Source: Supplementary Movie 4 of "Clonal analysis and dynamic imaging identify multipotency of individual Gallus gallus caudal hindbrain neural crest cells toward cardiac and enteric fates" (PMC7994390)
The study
The authors label neural crest cells in chick embryos with replication-incompetent retroviruses encoding fluorescent proteins, and use clonal analysis, photoconversion, live imaging and receptor perturbation to ask how cells from different levels of the caudal hindbrain choose their routes and fates.

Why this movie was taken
It is a replicate of a lateral-view recording of the cardiac neural crest (from mid-otic to somite 3), made around the pharyngeal arches and developing gut, with no perturbation. Virus was injected into the neural tube at stage HH9; embryos were harvested about 22 h later (HH13) and tissue was cultured for imaging. Infected cells express H2B-YFP, a nuclear label, shown in green. Small coloured dots are probably overlays from cell tracking; the file does not explain them. The matching figure colours tracks by time, purple to red. Single panel; no clock, scale bar or orientation label in the frames; frame interval not stated.

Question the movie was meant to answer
How do labelled cardiac neural crest cells move along the anteroposterior axis in this region?

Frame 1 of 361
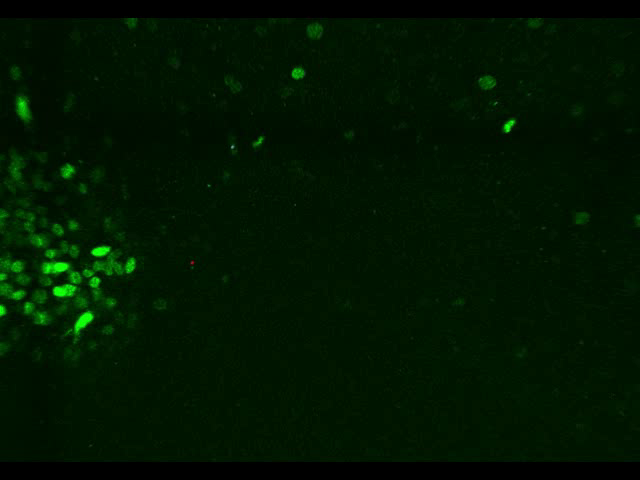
Cardiac neural crest cells, born in the dorsal neural tube between the mid-otic level and somite 3, leave that epithelium and travel ventrolaterally toward the caudal pharyngeal arches. From other work, some go on to the heart's outflow tract, where they help divide it, and others enter the foregut to form enteric neurons and glia. Cells in the stream balance contact repulsion, mutual attraction and local guidance cues, so each may persist in one direction, wander or turn back. The movie asks how those choices add up along the head-tail axis.

The virus cannot spread between cells, so H2B-YFP marks infected neural tube cells and their descendants; the dark tissue is probably full of unlabelled cells.

At the start, labelled cells are packed into a dense group with a ragged margin, and only a few faint nuclei lie beyond it, as expected for a stream already out of the neural tube by HH13. Nuclei range from round to elongated, and one very bright cell trails a thin extension, suggesting a polarised, motile shape. Brightness probably varies with expression and depth. The scattered, larger round nuclei elsewhere may belong to another tissue layer. One still frame cannot show direction, and head and tail are unmarked.

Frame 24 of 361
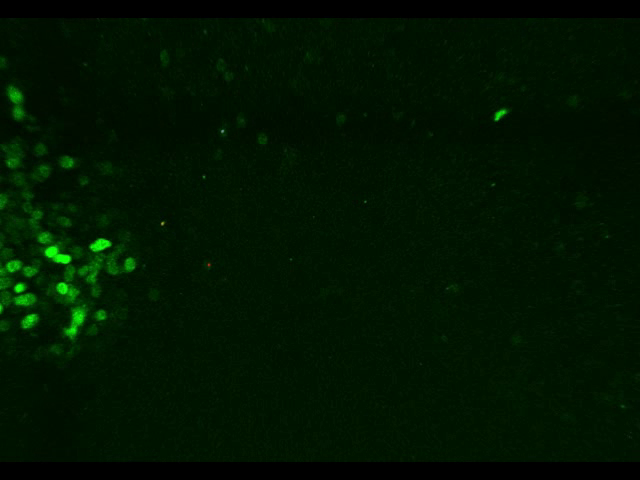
The cardiac crest cells are rearranging within their stream more than extending it: they exchange neighbours and change shape, while the cells at the front hold nearly the same position. Among the brightest cells, one clumped signal resolves into two adjacent nuclei, and the cell that trailed a thin extension becomes broader and blunter, as if its polarity is being remodelled. Near the top of the group, an elongated signal also becomes two stacked nuclei. Division could explain this, but no condensed chromosomes are visible, so two overlapping cells sliding apart fits equally well.

This is probably contact-driven jostling, since in crowded crest each collision can collapse a protrusion and redirect the cell. Cells beyond the group shift together by a small amount, suggesting tissue drift, so modest displacements should not be read as migration. Several large round nuclei fade over the interval, probably as a separate, perhaps superficial layer leaves focus, though cell loss is possible.

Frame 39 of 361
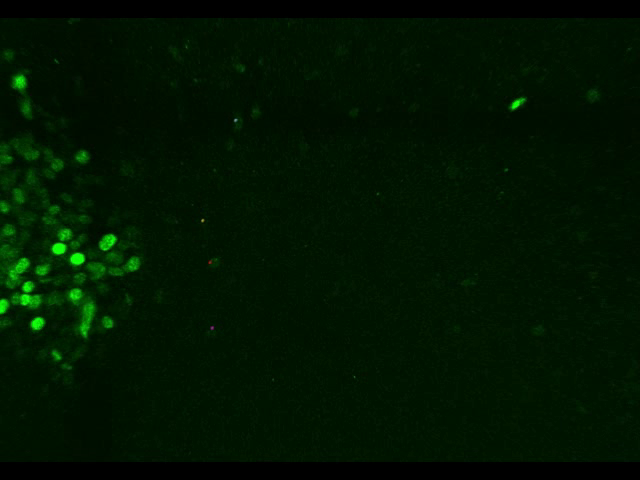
The cardiac crest cells are spacing out within their stream, while its leading margin makes little headway of its own. The two brightest neighbours, touching before, now sit about a nucleus apart, and both have become rounder. The pair of nuclei near the top also separates. This could be contact repulsion, or sister cells parting after a division; similar brightness fits sisters, but no mitosis is visible. The cell that had looked blunt now has a long, straight signal, so it has probably repolarised or is being squeezed between neighbours.

The earlier drift caution holds more strongly. Isolated cells far from the group all shift the same way, and the farthest tend to shift most, as if the explant is stretching or spreading as well as drifting. The front cells move less than that, while some cells along the stream's lower edge shift slightly the opposite way, so the group broadens. Some of that may be active dispersal, but tissue deformation cannot be excluded.

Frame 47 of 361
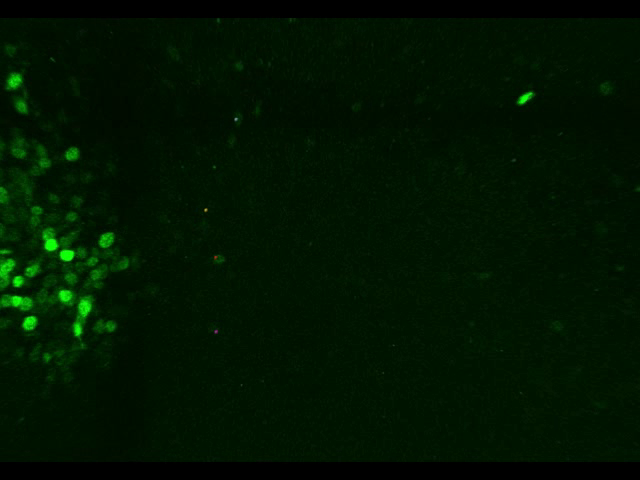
The labelled crest cells shift back together, away from the open tissue. The two brightest neighbours move as a pair with their spacing almost unchanged, so this interval gives no support for continued repulsion between them. Isolated cells far from the stream shift the opposite way, and cells between move little. That gradient fits stretching or spreading of the explant better than mass reversal of migration, although active retreat by the crest could add to it.

Individual behaviour shows against this shared motion: a large oval nucleus near the front nearly holds its place while cells behind it recede, and a cell at the lower margin advances slightly, with a fainter nucleus now visible beside it. The long, straight signal now has two lobes joined by a narrow bridge, with a fine process at its lower end. It may be one nucleus pinched between neighbours or two cells end to end, so my earlier single-cell reading is uncertain; no condensed chromosomes establish division.

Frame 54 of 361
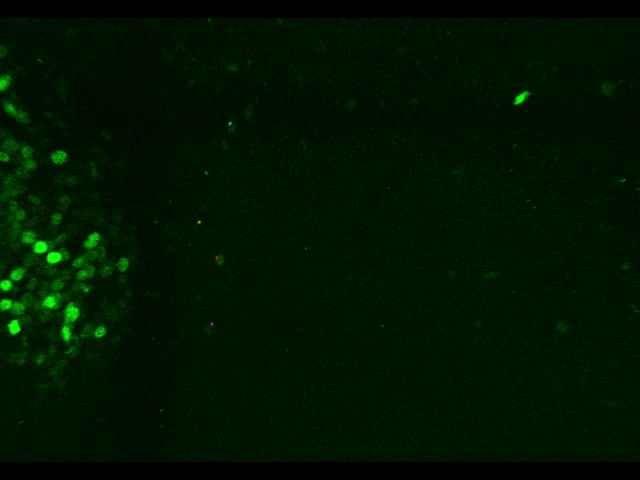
The crest stream keeps shifting back as a unit, but one frontal cell resists. The two brightest neighbours keep their spacing, and the large oval nucleus that had held its place now recedes with them, so that stability was temporary. Several distant cells shift the other way while an isolated cell ahead of the stream stays put, as continued stretching of the explant would predict.

The small nucleus at the front edge keeps its position and changes from oblique to rounder as its followers withdraw, opening a gap. It has probably advanced relative to its neighbours, through its own traction or looser contacts. Two tracked positions ahead of the stream also converge along the axis parallel to its front, a hint of individual movement, although their nuclei are very faint.

The two-lobed signal persists without its lobes separating, giving no new support for division. At the lower margin, one nucleus becomes angular and compact: deformation or early chromatin condensation are both possible.

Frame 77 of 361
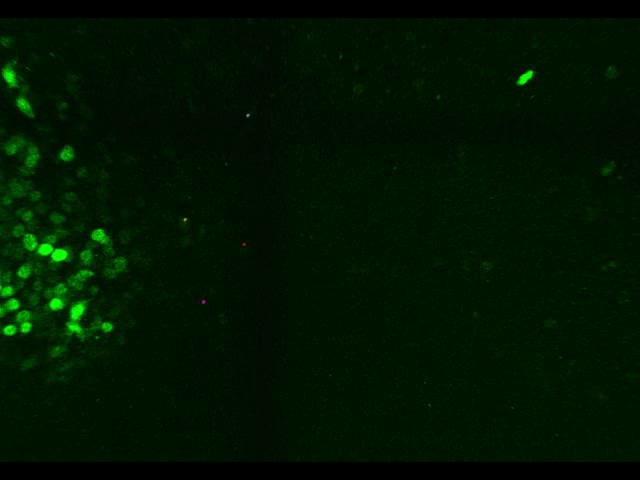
A crest cell at the stream's lower edge has probably divided. The angular, compact nucleus noted earlier is replaced by two smaller, bright nuclei flanking its old position, about a nucleus width apart from the start, which then round up without separating further. Two flanking nuclei replacing one favour early chromatin condensation over deformation, although no anaphase is resolved. Division would add cells to the stream while it disperses.

Most of the stream now shifts forward again, including the two brightest neighbours, whose shared axis turns slightly. The frontal cell slips back a little and its followers close the gap, so its earlier lead was temporary. In the two-lobed signal, the lower lobe becomes broader and irregular, favouring two cells remodelling their shapes independently.

Distant cells now shift mainly parallel to the stream's front, much farther than the stream does, so tissue deformation has changed direction. Ahead of the stream, one tracked cell with a faint nucleus advances nearly two nucleus widths, about twice the stream's shift or more, which suggests individual migration. Tracked positions that move toward the stream give no such evidence: one jumps to a different faint nucleus and another briefly leaves its nucleus behind.

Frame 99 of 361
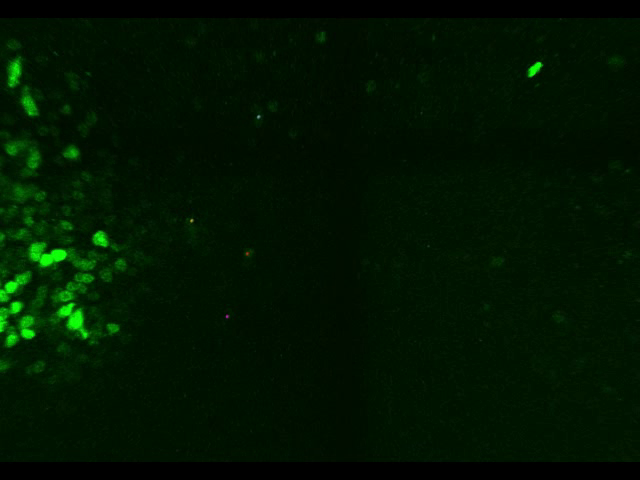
The crest stream is fanning out while its cells stay in close contact. Upper cells barely move along the front while many lower cells shift down it by about a quarter of a nucleus width, and distant cells move farther from the stream, so tissue stretching again contributes. Ahead of the stream, the lowest tracked position leaps away early on, but its faint nucleus had stayed put, so this is a tracking correction rather than a fast cell. Another tracked nucleus moves mainly down along the front while the farthest cells move the other way, a modest hint of individual steering.

Within the group, the two brightest neighbours close up and pivot around each other, and a third cell comes against them, which argues against lasting repulsion. The two-lobed signal bends, then collapses into one broad body with a fine process, while the cell behind moves up against it. My two-cell reading now looks weaker; one pinched nucleus regaining its shape, or two overlapping cells, fits as well. The pair attributed to division keeps its spacing. Faint round nuclei reappear ahead of the stream, suggesting that focus, rather than cell loss, explained at least some of the earlier fading.

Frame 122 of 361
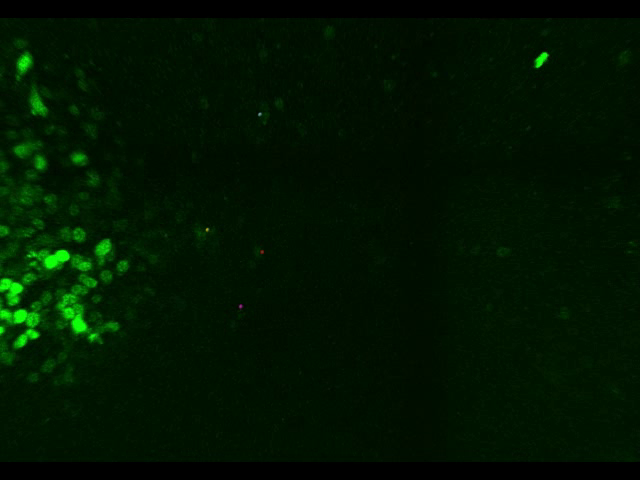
One crest cell has probably died by apoptosis: the third nucleus that had come against the two brightest neighbours first shrinks to a compact, brighter body, then breaks into a loose cluster of specks that persists. Chromatin condensation followed by nuclear fragmentation explains that order better than mitosis, which should yield two daughter nuclei. Developmental death, culture stress and light damage are all possible. The adjacent pair stays in contact and intact, so the loss is confined to one cell.

The surviving stream shifts modestly forward, and an upper cell tapers into a pointed, triangular form, probably polarising or being stretched. Three tracked positions ahead of the stream advance about twice as far as most stream cells, two of them converging along the axis parallel to its front, while a fourth barely moves. This supports individual migration, though some dots jump away from faint nuclei, so short steps are unreliable. More nuclei resolve as separate rings, probably a focal change rather than proliferation.

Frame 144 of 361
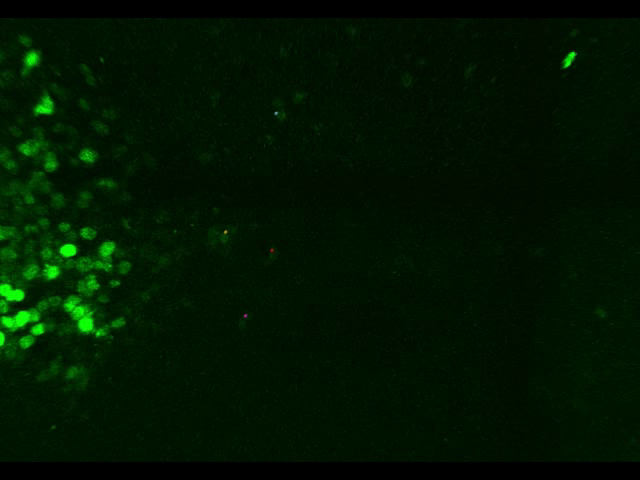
The paired bright crest cells part, and the cell beside the apoptotic remains changes. The specks first lie behind the pair, then along its lower side, and end against the lower partner. As the two nuclei separate by more than a nucleus width, the upper one rounds up and stays bright, while the lower turns dimmer, irregular and granular. The lower cell may be engulfing the debris, as crest cells do in other systems, but it could be dying itself or leaving focus. Its contact with the upper cell was therefore long but not permanent.

The stream moves forward slightly, while most distant cells travel several times farther, so forward stretching explains much of the shift. Two tracked positions ahead of the stream roughly match that gradient and two lag behind it, one also veering along the front. My earlier reading of their greater advance as individual migration was too strong; the differing directions are better evidence.

The tapered upper cell broadens into a multi-cornered form, suggesting its polarity is not fixed.

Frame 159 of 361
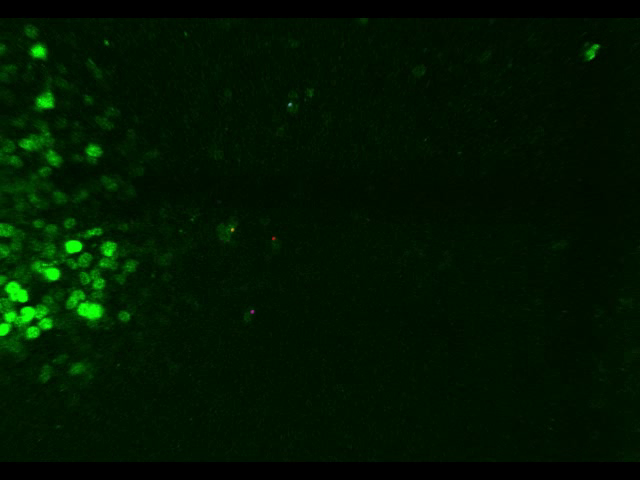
The lower of the two formerly paired crest cells appears to have survived beside its dead neighbour. Its nucleus goes from granular back to smooth, bright and round, so my suggestion that it was dying now looks wrong. The specks end up as a thin streak along its rear upper side. Debris overlapping the nucleus probably caused the granularity, and engulfment remains unproven.

Toward the front, one broad, irregular signal becomes lobed and then resolves into two nuclei, and a bright nucleus lower down gains an equally bright neighbour. Division is possible in both, but sliding and turning of overlapping cells in the crowd fits as well, since no mitotic figure is clear. The small front-edge cell rounds up.

The stream slips back slightly and then shifts forward by about half a nucleus width, while the farthest cell moves about three times as far, so graded tissue stretching accounts for most of the shift. One tracked cell ahead moves mainly up along the front, but its nucleus goes about as far as the distant tissue does in that direction. Only its small lag in the forward direction is its own, so this interval adds little evidence of steering.

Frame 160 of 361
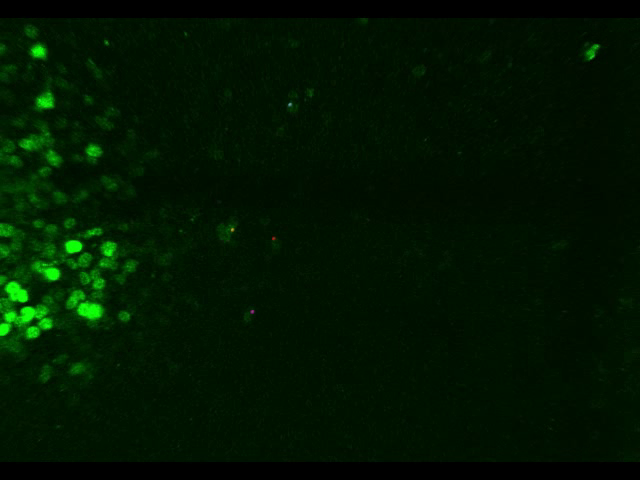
This frame repeats the image before it, so it shows no new moment in the crest's behaviour. The nuclei keep the same shapes, spacing and fine texture, the streak of apoptotic debris still lies along the rear upper side of the surviving bright cell, and the tracked cells ahead stay in place.

The stillness therefore says nothing about whether the forward shift of stream and tissue continued, stopped or rebounded, and it should not be taken as a pause in migration. The closely paired bright nuclei near the front likewise remain side by side without adding anything for or against division. Each new image brings several cell movements at once, because the movie samples the tissue in steps. A sudden shift can thus be slow movement between two images, and only its pattern across the tissue separates migration from displacement.

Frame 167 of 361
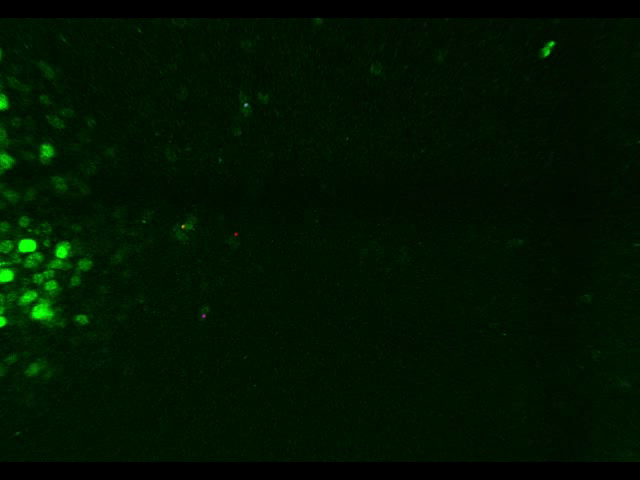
The crest cells and the tissue ahead of them are carried backward almost as one body, by about three nucleus widths, so this is not the stream retreating. Stream cells, tracked cells and the farthest isolated cell move by nearly the same amount, unlike the earlier graded stretching. The faint joins between the imaged fields jump back too, so a reset of the view is likelier than a real move of the explant. It takes the stream's rear out of sight; that loss says nothing about cell number or survival.

Within this shared motion, the contacts still change. The surviving bright cell keeps its spacing from its former partner. The two closely paired nuclei near the front merge into one dimmer, irregular signal, which favours overlapping cells turning past each other over daughters separating. The front-edge cell flattens and gains very slightly on its followers. A long nucleus above the former pair turns faint and speckled, through a focal change or possibly early fragmentation. Ahead of the stream, the tracked nuclei mostly keep pace with the tissue, so this interval adds no clear evidence of active steering.

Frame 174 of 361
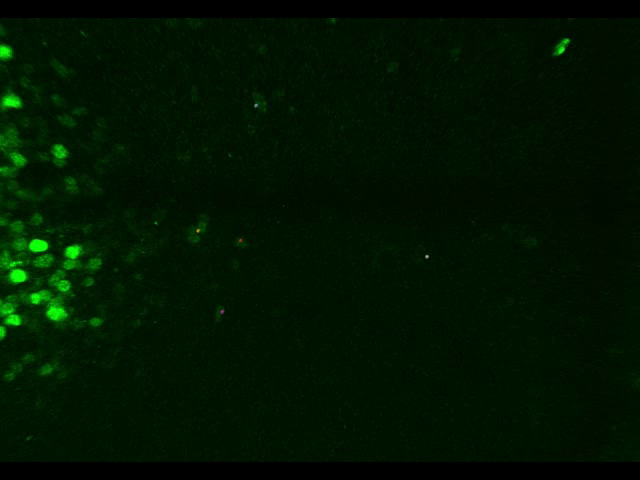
The crest stream and the distant tissue shift forward together by about a nucleus width, so most of this displacement is not migration. Rear cells re-enter view, confirming that their loss reflected the earlier shift. The lower stream cells gain slightly on the two bright former partners, whose spacing stays constant. That could be modest active advance or uneven stretching.

Ahead of the stream, one tracked position lags and veers along the front, but much of that is the marker settling onto its cell: the faint nucleus itself moves forward about two thirds as far as its surroundings and hardly veers. It falls back slightly relative to its neighbours, which is only weak evidence of steering. Another tracked position now sits between two clearer adjacent nuclei, making its cell identity uncertain.

The streak of apoptotic debris persists beside the surviving bright cell, so clearance looks slow or incomplete. The speckled nucleus above the former pair fades almost completely, through death or loss of focus. Lower in the group, one nucleus becomes compact and brighter beside a dimmer neighbour; overlap or early condensation could explain it, but no division is visible.

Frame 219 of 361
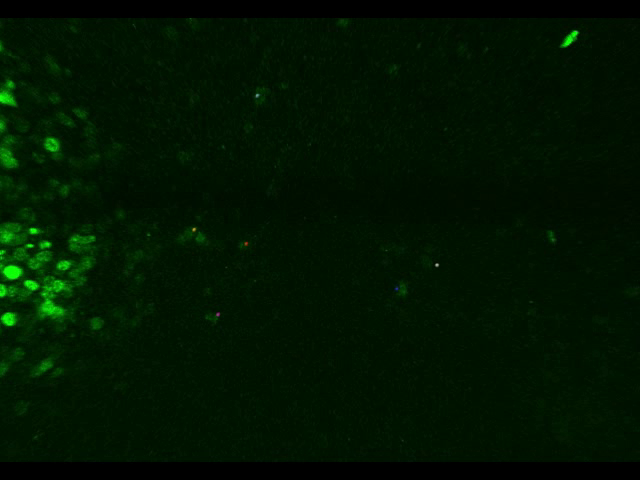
A second bright crest cell has probably died by apoptosis: the upper of the two former partners first elongates into a blunt bar, then breaks abruptly into unequal bright bodies that scatter as smaller, dimmer pieces. The elongation alone could suit mitosis, but daughters should be two similar nuclei that re-form and grow, so fragmentation fits better. A third may be following about two nucleus widths away: the bright nucleus at the front of the group, once a large oval, elongates, compacts, and then turns broad, dim and ragged. The lower partner stays smooth and round beside these losses. Light damage or culture stress could contribute, as could developmental death.

The stream drifts backward while the farthest cell moves the other way, again matching a stretching explant, yet the small cell at the lower front edge holds its place and so gains on its followers. Ahead of the stream, the lowest tracked nucleus slips back less than half a nucleus width while a nearby one barely moves, only a weak hint of steering. Another tracked position appears farther ahead, with a nucleus gradually becoming visible beside it, probably by entering focus. Lower in the stream, a broad nucleus resolves into two, then the region becomes irregular again, more like overlap than division.

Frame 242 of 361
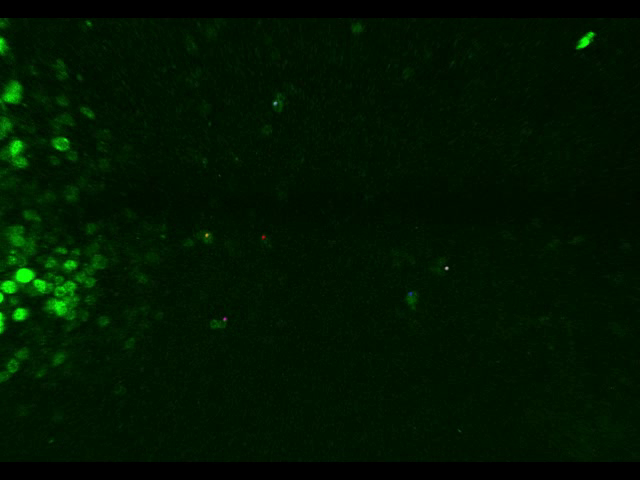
A third crest cell in the stream has probably died by apoptosis. The ragged nucleus at the upper front edge of the lower group breaks into a scatter of specks and one small, bright body, which shrinks and fades. No daughter pair appears, and breakage after compaction fits death better than the loss of focus that could have mimicked a simple fading. It lies close to the second dead cell, so local damage is possible.

The debris of that second cell is being cleared or is leaving focus: its bright bodies become fewer, then a thin curved streak, and are hardly distinguishable by the end. Phagocytosis by neighbours is likely, though no engulfment is resolved. The surviving bright cell briefly widens into an oval and rounds up again, showing no sign of following its dead neighbours.

The stream shifts forward by more than half a nucleus width and the farthest cell by about one, so tissue stretching dominates. Against it, one tracked cell ahead moves upward along the front while its neighbours shift slightly downward, and the lowest tracked nucleus lags. These differences suggest individual steering, but faint nuclei and jumping dots leave it uncertain.

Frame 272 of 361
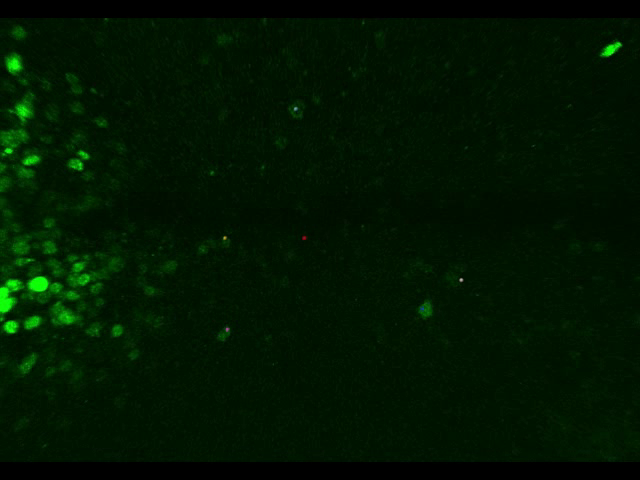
A crest cell at the front of the upper group has probably divided, in the clearest mitotic sequence so far. Its oval nucleus, which had a dim centre, becomes ragged and bright, compacts into a thick bar, opens into a rosette, and is replaced by two close bright bodies. H2B marks chromatin, so this suits condensation, a metaphase plate that turns to face the viewer, and chromosome separation. The bodies are unequal, which could reflect tilt or focus, and fragmentation stays possible until both re-form round nuclei. The surviving bright cell again turns oval and then rounds up, so that shape change alone does not signal death or division.

The stream shifts forward about a nucleus width and the farthest cell nearly twice as far, consistent with stretching. Ahead of the stream, the lowest tracked cell and its nucleus lag, supporting individual steering. One tracked position leaps well beyond the tissue's shift late on, but no clear nucleus accompanies it, so this is weak evidence of migration.

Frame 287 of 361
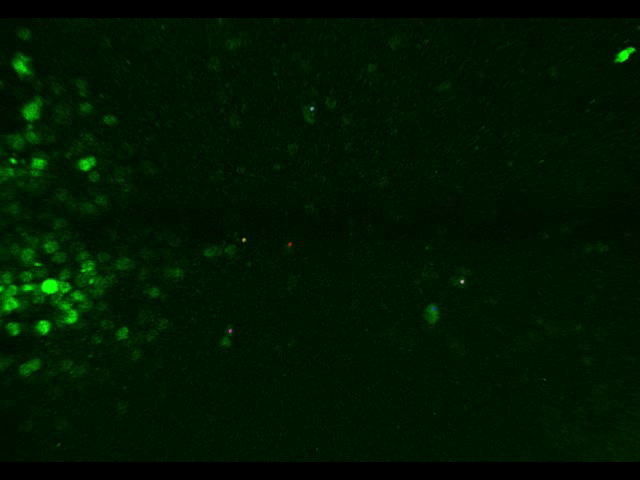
The explant is shearing and stretching as it shifts, so unequal advance need not mean individual steering. Crest cells of the upper stream move forward by a little over half a nucleus width, while several cells near its front and lower edge advance much less. The lowest tracked cell ahead lags to a similar extent, so I was too quick to read that lag as steering. The upper tracked cell goes almost a nucleus width, about as far as the farthest cell. The earlier leap by another tracked position also looks wrong: it jumps back onto a very faint nucleus, more like a tracking correction than a cell reversing.

The two bodies at the upper front become one broad, slightly lobed nuclear signal. They do not scatter, which weakens fragmentation, and overlapping daughters rebuilding their nuclei would fit, but two separate round nuclei are not yet visible. In the lower group, small bright bodies appear in the cells ahead of the surviving bright cell, which stays intact and rounds up again. Another compact, very bright body lies with a fainter speck beside a cell at the rear of the upper stream. Condensing chromatin or apoptotic fragments are possible in both places.

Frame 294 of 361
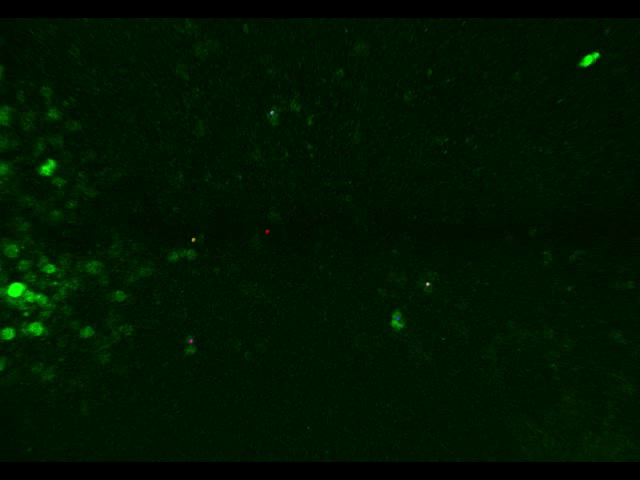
The crest stream and the tissue ahead of it are carried backward almost rigidly by two to three nucleus widths, so this is not collective retreat. Stream cells and the farthest cell shift by nearly equal amounts, which points to a displaced explant or field rather than stretching or shear. The rear cells pass out of view, so their disappearance is not death.

The nucleus attributed to division at the upper front keeps its place relative to its neighbours and becomes more distinctly two-lobed and notched. It still does not scatter, so overlapping daughters remain likelier than apoptotic fragments, though two separate nuclei are not resolved. In the lower group, most small bright bodies are no longer distinct while many nuclei dim, probably a focal change; the brightest cell stays intact.

Ahead of the stream, one tracked nucleus turns brighter and clumpier, through focus or early chromatin condensation. Two tracked positions depart from the shared shift in opposite directions, but neither has a clear nucleus beneath it, so steering is unproven.

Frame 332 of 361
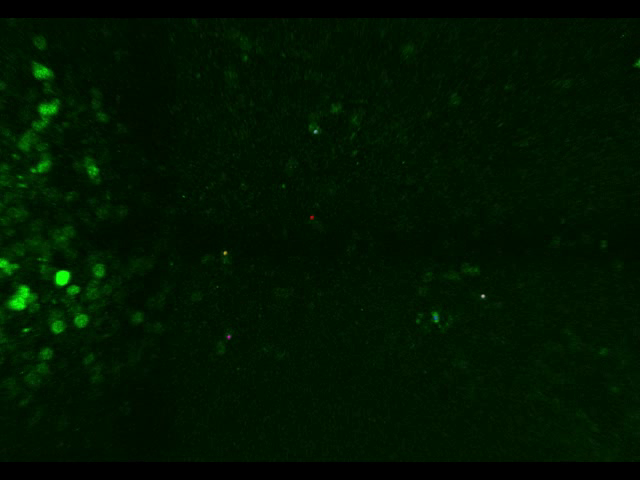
A fourth crest-lineage cell has probably died by apoptosis, this time a tracked cell well ahead of the stream. The nucleus that had turned clumpy first becomes lobed, then separates into three unequal bodies and scatters into smaller, dimmer pieces. That order favours condensation and fragmentation over the focal change I had allowed, and over mitosis. Its dot now follows a fragment, so its later path says nothing about migration.

The nucleus attributed to division at the upper front fades, probably with focus, and then returns in the same place, beside the same dim companion, as two overlapping ring-like nuclei. Two intact nuclei where the mitotic figures stood are what reassembled daughters should look like, so division is now much likelier than fragmentation.

The stream and the cells ahead move forward slowly, then jump together by about two nucleus widths at the end, so the explant or field has shifted again. Rear and upper stream cells re-enter view, which explains their apparent increase; bright specks beside an upper rear cell may be older apoptotic debris. Before the jump, the bright survivor gains slightly on the two nearest tracked cells, through active advance or uneven deformation. It flattens and rounds up again, still intact.

